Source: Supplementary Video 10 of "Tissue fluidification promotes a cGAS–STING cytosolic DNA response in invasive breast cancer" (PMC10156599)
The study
The authors ask how collective cell motion in dense epithelia and breast tumours relates to the state of the cells, using cultured monolayers, mouse tumours, human tissue and patient-derived organoids.

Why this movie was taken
To follow nuclear motion in living human breast cancer organoids embedded in Matrigel. Nuclei are labelled with NucLight and shown as a red 3D rendering. Five organoids are shown side by side, three under the printed label 'Rotating' and two under 'Non Rotating'; the authors' cut-off is an average angular speed of 0.03 cycles per hour. Each box is 200 µm along x and y. The graph below each box plots angular velocity (cycles/h) against time (h): thin blue, orange and yellow curves are the x, y and z components, the thick black curve the angular speed. The green and black straight lines through the renderings are not explained in the caption. Fluorescence time-lapse, one image every 15 min for 24 h.

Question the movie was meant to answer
How does each organoid move as a whole over a day, and how does this differ between organoids?

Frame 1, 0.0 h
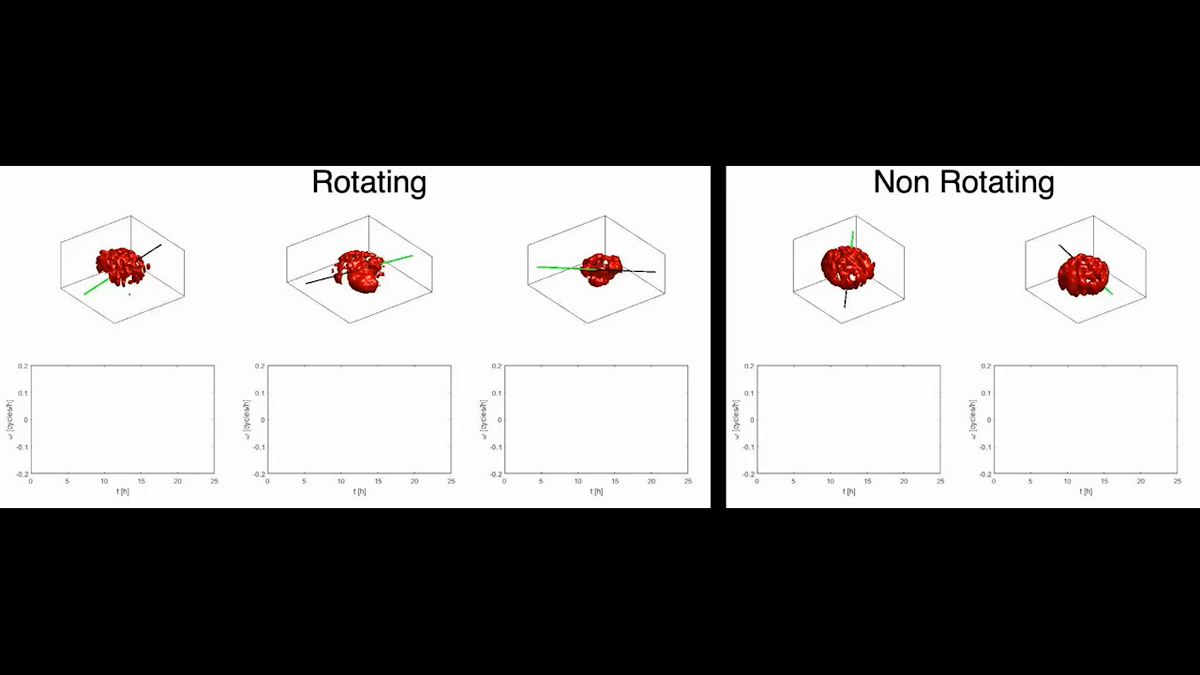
Each organoid is a cluster of human breast cancer cells held together by cell-cell junctions and embedded in Matrigel, a gel rich in laminin and collagen IV. NucLight marks only the nuclei, so the cell bodies, junctions and matrix between and around them are unseen. In other epithelial spheres and acini, outer cells grip the matrix through integrins and crawl using actin protrusions and myosin contraction. If junctions align their polarity, the whole cluster turns; if cells pull in conflicting directions, or the tissue is jammed, their pulls cancel and it stays put. The experiment asks which of these happens over a day. The authors' cut-off, 0.03 cycles/h, is about one turn in 33 h, so "non rotating" can still include slow drift.

At the start, all five are already multicellular, roughly 80–130 µm across. The two non-rotating organoids are compact and nearly round, with closely packed nuclei. The rotating group is more varied: one is small, and two have irregular, incomplete nuclear shells. The middle one carries a large smooth mass, probably crowded nuclei that the rendering has merged, beside a patchier cap. These uneven features should serve as landmarks for any turning. The graphs are empty, so no motion can be judged yet, and shape alone does not establish a cause.

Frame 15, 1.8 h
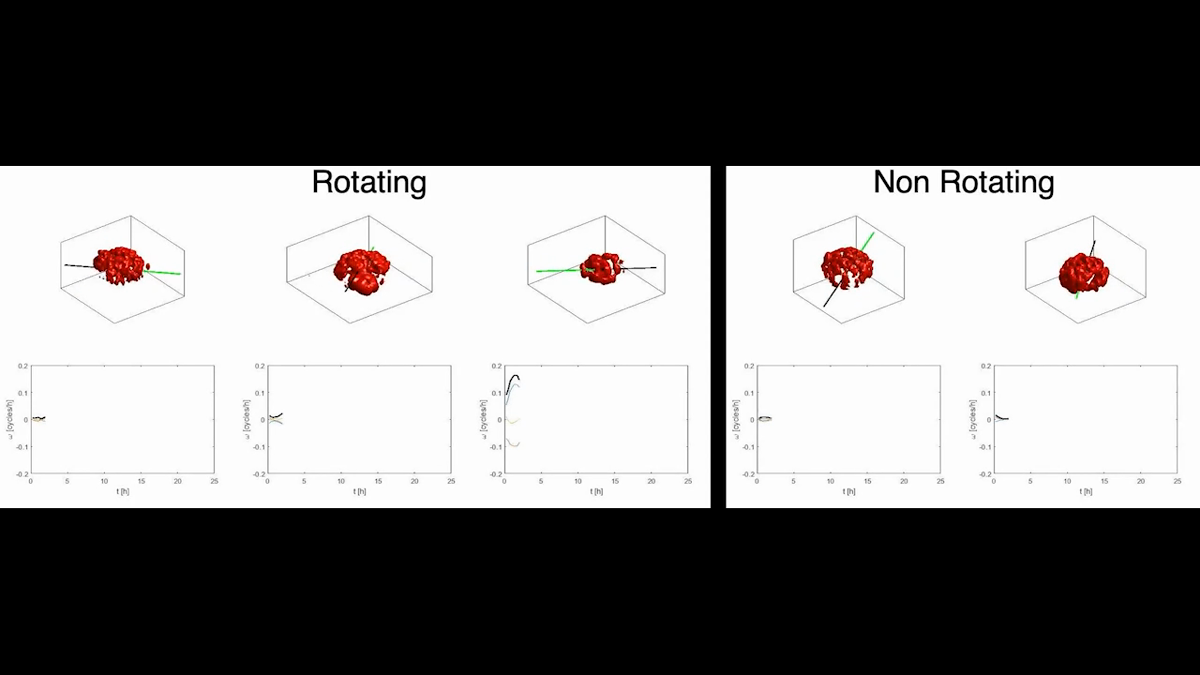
Only the smallest organoid is clearly turning as a unit. Its angular speed climbs from about 0.09 to 0.16 cycles/h, then eases slightly, a pace of one turn in six or seven hours. At its size, that carries equatorial nuclei at very roughly 40 µm/h, plausible for crawling epithelial cells. The line through it holds nearly the same direction while its nuclear pattern changes. If that line is the rotation axis, its cells already share a direction, probably through junction-coupled polarity and traction on the matrix.

The other two "rotating" organoids remain below 0.03 cycles/h, the middle one creeping up to about 0.02, so at this stage they do not behave differently enough from the non-rotating pair to earn their label. Their lines swing, as do those of the non-rotating pair, as expected when weak, uncoordinated movements leave no stable axis. Gaps open in both non-rotating nuclear shells despite near-zero speed. The overall width barely changes, so dimming below the rendering threshold is more likely than nuclei moving apart.

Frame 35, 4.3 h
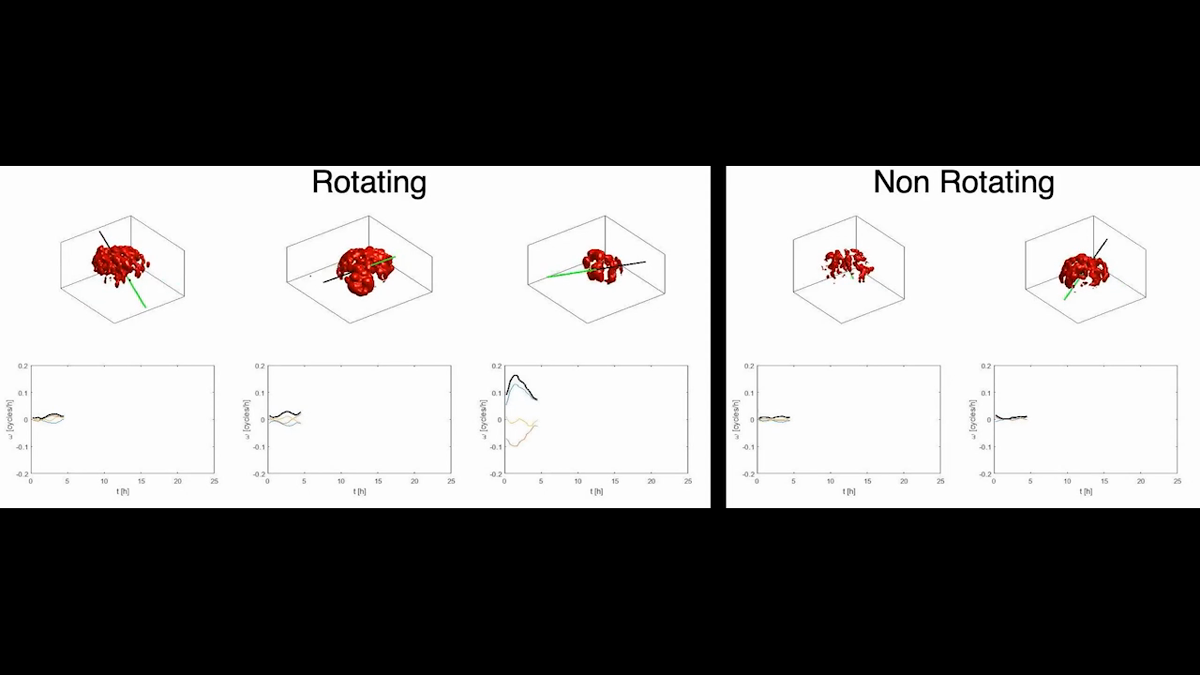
The smallest organoid is still turning but losing drive: its angular speed falls steadily from about 0.16 to 0.075 cycles/h, nearly 0.3 of a turn in this interval. Its line tilts only modestly as the velocity components shrink toward zero, so the cells seem to keep much of their shared direction while pulling less effectively. Weaker traction, more matrix resistance or some cells falling out of alignment could each do this; nuclei alone cannot separate them.

The middle organoid reaches about 0.03 cycles/h, dips and recovers as its components change and its line swings, as if its cells start to move together without settling on an axis. The first organoid peaks near 0.02 and eases.

Both non-rotating organoids stay near 0.01 cycles/h. The first one's nuclear shell thins steadily to scattered fragments, about 40% of the area it first covered, and the second thins to about 60%. The nuclei are probably still there: in the study's companion movie of labelled nuclei, a non-rotating organoid dims by about a quarter over the same hours while its nuclei stay recognisable.

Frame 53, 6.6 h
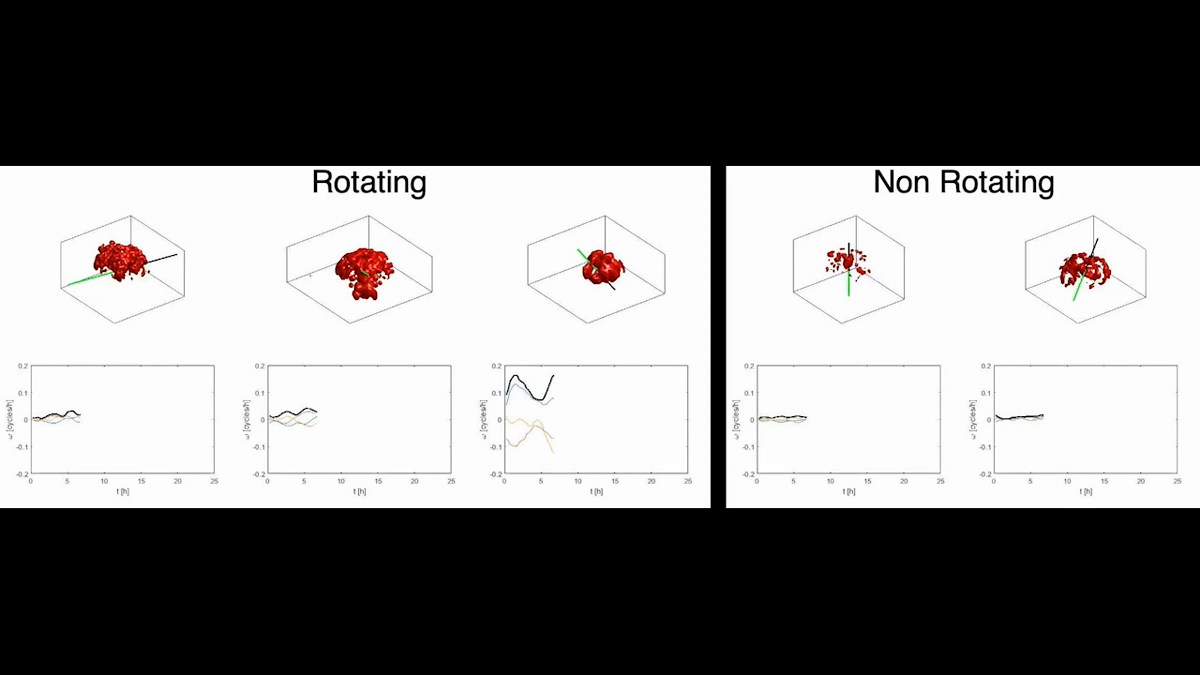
The smallest organoid has recovered its drive, but its cells now turn it about a different axis. Angular speed bottoms out near 0.07 cycles/h around 5 h and climbs back to about 0.16. Its line swings sharply at that minimum, then holds nearly steady through the acceleration, while the velocity components return in a new mix. So the slowdown now looks less like the simple loss of drive I described earlier and more like a change of shared direction: some cells probably fell out of alignment, their pulls partly cancelled, and neighbours then re-aligned. Full recovery within two hours argues against lasting exhaustion or a stiffening matrix.

The middle organoid peaks near 0.04 cycles/h and eases to about 0.03, its line still reorienting, and its protruding nuclear mass narrows and breaks up, through turning, rearrangement or thresholding. The first organoid only touches 0.03 as its line swings widely, so alignment there remains weak.

Both non-rotating organoids stay near 0.01–0.015 cycles/h, without sustained coordination. Their nuclear signal keeps fading in step, to about a sixth of the starting rendered area in the first and half in the second. A shared time course in separate organoids suggests a common imaging cause, such as focus, rather than nuclear loss.

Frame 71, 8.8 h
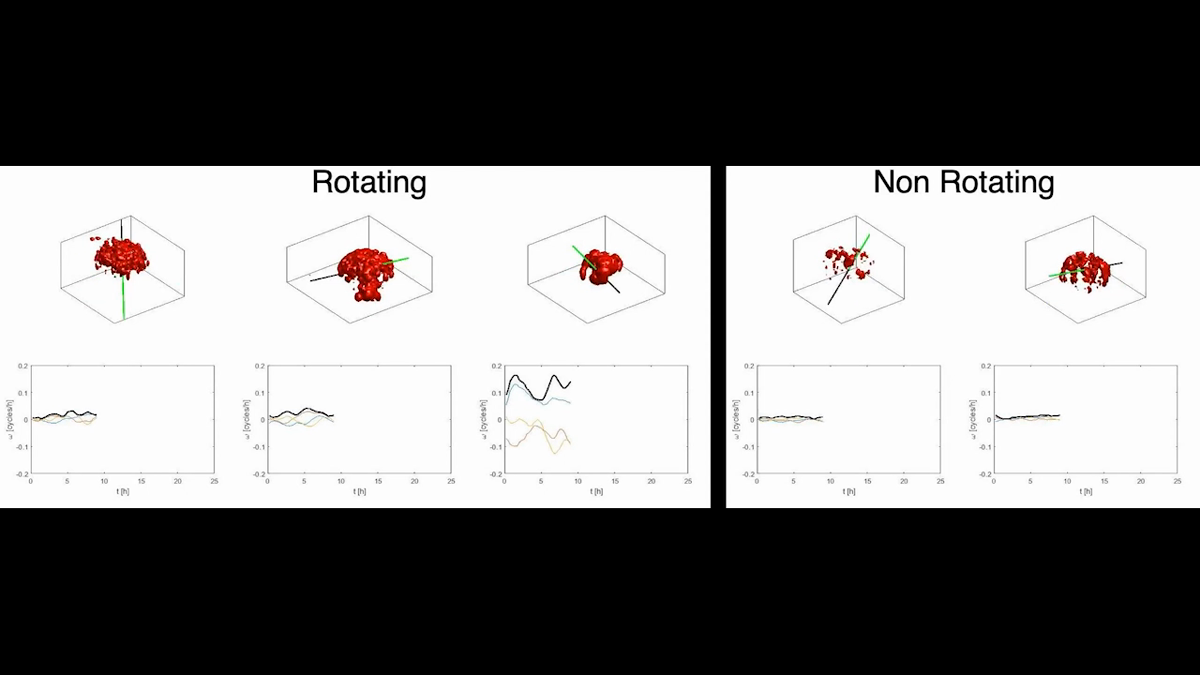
The smallest organoid keeps turning, by about 0.3 of a turn, but its drive fluctuates: angular speed falls from about 0.16 to 0.115 cycles/h near 8 h, then rebounds to about 0.14. Unlike the slowdown at 5 h, its line barely swings, although the changing mix of components suggests some tilt hidden by the viewing angle. Its cells therefore seem to stay largely aligned while their net pull varies, perhaps as individual cells tug out of step or adhesions turn over.

The middle organoid loses its weak coordination, slowing from about 0.03 to 0.015 cycles/h as its line swings right round. Its protruding nuclear mass is a connected stalk again, so the break-up I noted was probably viewing angle or thresholding. The first organoid rises briefly to nearly 0.03 and fades as its axis wanders; small nuclear fragments appear outside its shell, perhaps from loosely attached cells.

The first non-rotating organoid almost stalls, dropping to about 0.005 cycles/h near 8 h as its velocity components cross zero and its line swings, while the second holds near 0.015. Nuclear signal in both stops fading near 7 h and begins to return, so the thinning is reversible.

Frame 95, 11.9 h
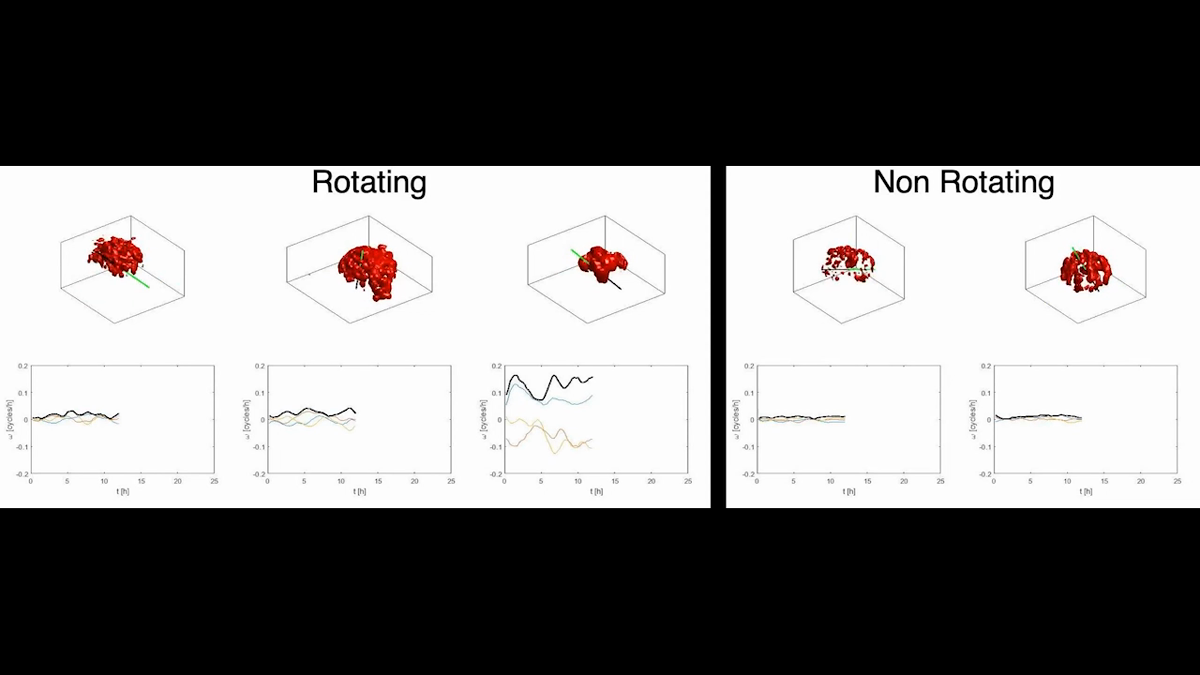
The middle organoid's cells regain shared direction, and this time they briefly hold an axis. Its line swings until about 10 h, then stays near vertical while angular speed climbs from 0.015 to 0.04 cycles/h, mostly through the z component. The nuclear stalk sweeps sideways with the cap, as expected if junctions carry the whole cluster round together. By 11.9 h speed has slipped to about 0.025, so alignment is still fragile, at under a tenth of a turn in all.

The smallest organoid makes nearly half a turn, mostly at 0.14–0.16 cycles/h. Its line barely moves, suggesting that its cells' alignment now outlasts fluctuations in pull. The first organoid nearly stalls around 11 h, its axis swinging, then recovers to about 0.025.

Both non-rotating organoids stay near 0.01–0.015 cycles/h, yet their nuclear shells fill in again: the second regains about four-fifths of its starting rendered area, the first only about a third. Recovery of both together within a few hours favours a signal crossing the rendering threshold and argues against wholesale nuclear loss.

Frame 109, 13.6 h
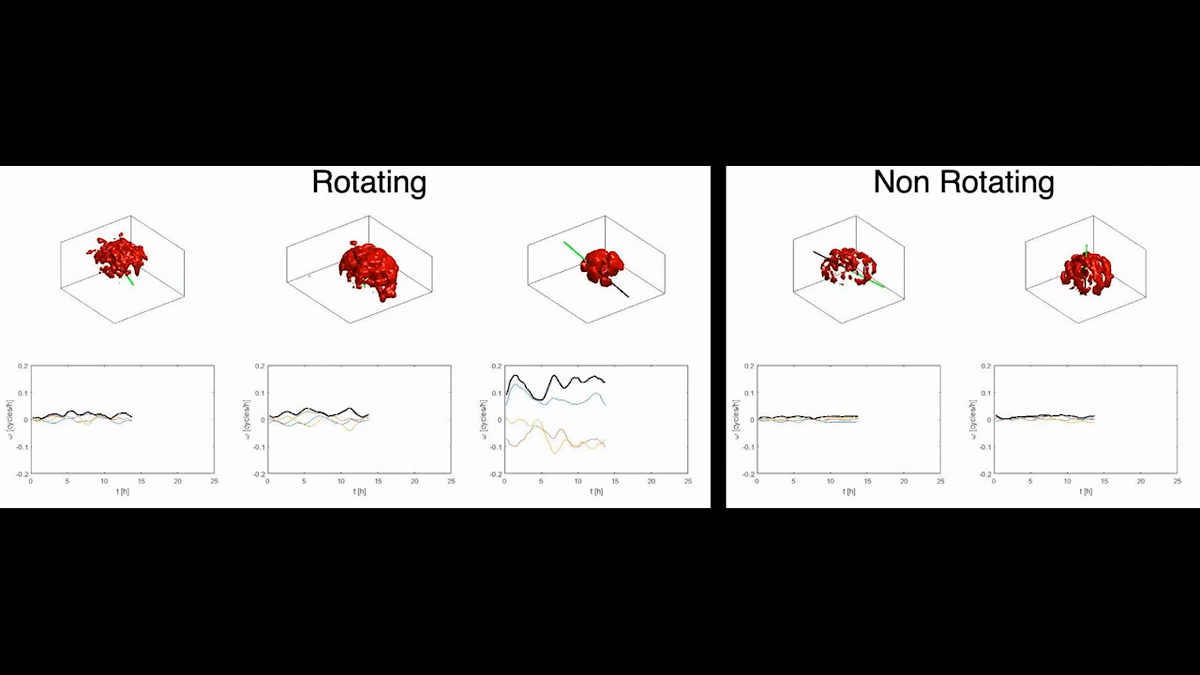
The middle organoid's cells lose the axis they had briefly shared, confirming that their alignment was fragile. Angular speed falls from about 0.025 to near 0.01 cycles/h as all three components converge toward zero. Its line swings from near vertical to almost horizontal around 13 h and back to steep, while cap and stalk hardly shift. With so little net motion, these swings probably reflect competing pulls, or noise in the fit, rather than cells choosing a new direction.

The smallest organoid turns about another quarter-turn, rising to about 0.16 cycles/h and then easing to 0.135. Its line stays nearly steady while its lobed nuclear outline becomes compact, consistent with turning to present another face. Junctional coupling probably keeps its cells aligned despite fluctuating traction.

The first organoid fades to about 0.01 cycles/h; nuclear fragments lie outside its shell again, so some cells may be loosely coupled. Both non-rotating organoids stay near 0.01, with no visible build-up of shared direction.

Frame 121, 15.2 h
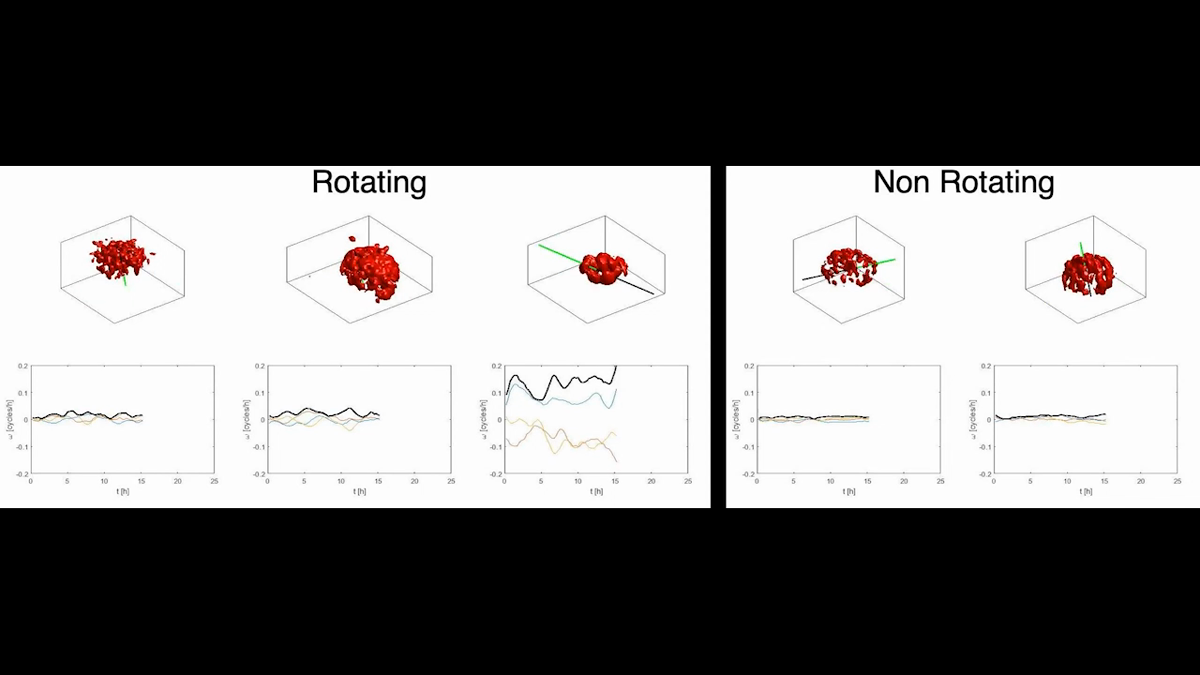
The smallest organoid's cells shift their shared axis and then drive the cluster faster than at any earlier point. Angular speed bottoms out near 0.13 cycles/h around 14.3 h, then climbs to the graph's 0.2 limit by 15.2 h, about a quarter-turn in all. Its line tilts progressively even before the acceleration, while one component strengthens and another weakens. Unlike the 5 h reorientation, this one costs little speed, so most cells probably stayed mechanically coupled and steered together. The surge could reflect better-aligned pulls, stronger traction or looser matrix; nuclei cannot distinguish these.

The middle organoid revives to nearly 0.03 cycles/h around 14 h, then eases toward 0.015, another short episode. A nuclear fragment separates above its cap and stays apart, perhaps a poorly attached cell or debris, though thresholding could hide a connection.

The first organoid remains near 0.01–0.02. One non-rotating organoid stays near 0.01 while its line swings; the other edges toward 0.02, too briefly to indicate sustained coordination.

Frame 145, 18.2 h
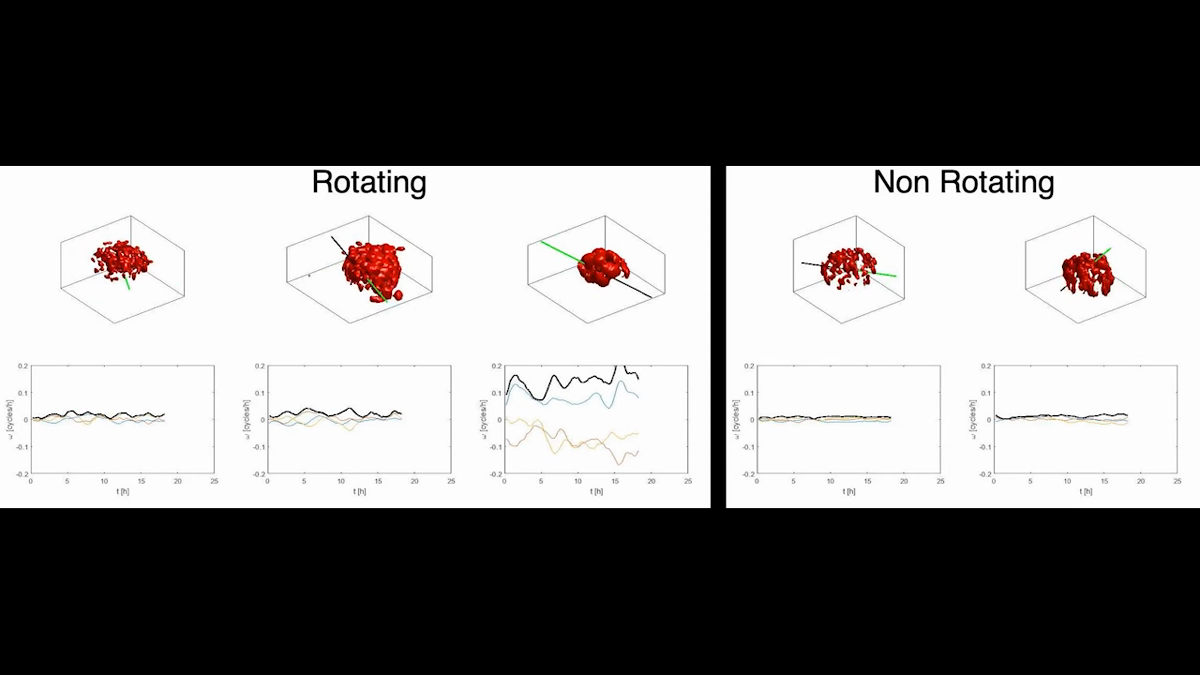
The smallest organoid's cells complete their surge and settle back to their earlier pace without losing their shared axis. Angular speed runs off the graph until about 16.4 h; the components suggest a peak near 0.22 cycles/h. It then drops to 0.17, holds there, and slips to 0.15, rather more than half a turn in all. Its line barely moves, which suggests that net pull varied while alignment held, probably through traction or matrix drag. A curved nuclear arm stays near one end of that line throughout. It may lie close to the pole, but a rotating organoid in the study's companion movie has a similar thin rim that stays put while nuclei turn inside it, so it may be material that does not join the rotation, or an optical edge.

The middle organoid revives from about 0.01 to 0.03 cycles/h near 17 h, then eases while its line changes little. Its stalk rounds into separate lumps and more nuclear fragments stand out from its edge, perhaps cells loosening, though brighter signal could also reveal them.

The first organoid stays near 0.01–0.02, little different from the second non-rotating one, which reaches about 0.02 before its line tilts. Coordination therefore looks graded across the two labels. The other non-rotating organoid remains near 0.01.

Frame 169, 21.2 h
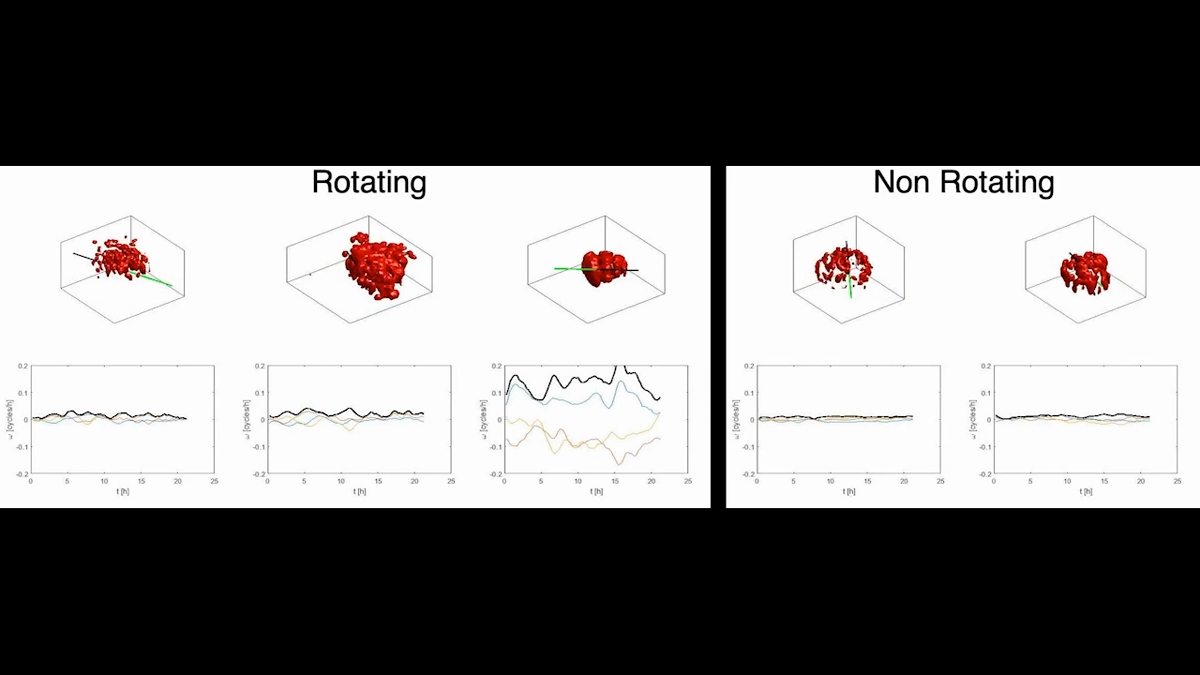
The smallest organoid's cells lose much of their net drive and begin to turn the cluster about a different axis, much as they did near 5 h. Angular speed falls from about 0.15 to 0.07 cycles/h by roughly 21 h, then starts to lift, giving about a third of a turn in all. The line holds its direction for the first half of the slowdown, then tilts toward horizontal as one component crosses zero and another fades. Net turning therefore weakens before direction visibly changes, perhaps because some cells fall out of alignment and cancel their neighbours' traction. The long-held axis was persistent, not fixed.

The middle organoid pulses between about 0.02 and 0.03 cycles/h without sustained acceleration. Nuclear fragments above its cap gather into a small cluster and others stand off its flank, widening the region its nuclei cover. They may be loosely attached cells rather than debris, though thresholding could contribute.

The first organoid nearly stalls, below 0.005 cycles/h by 21 h, as its nuclear shell breaks into more separate pieces. The second non-rotating one also falls back from 0.02, confirming that its rise was transient, and the other stays near 0.01.

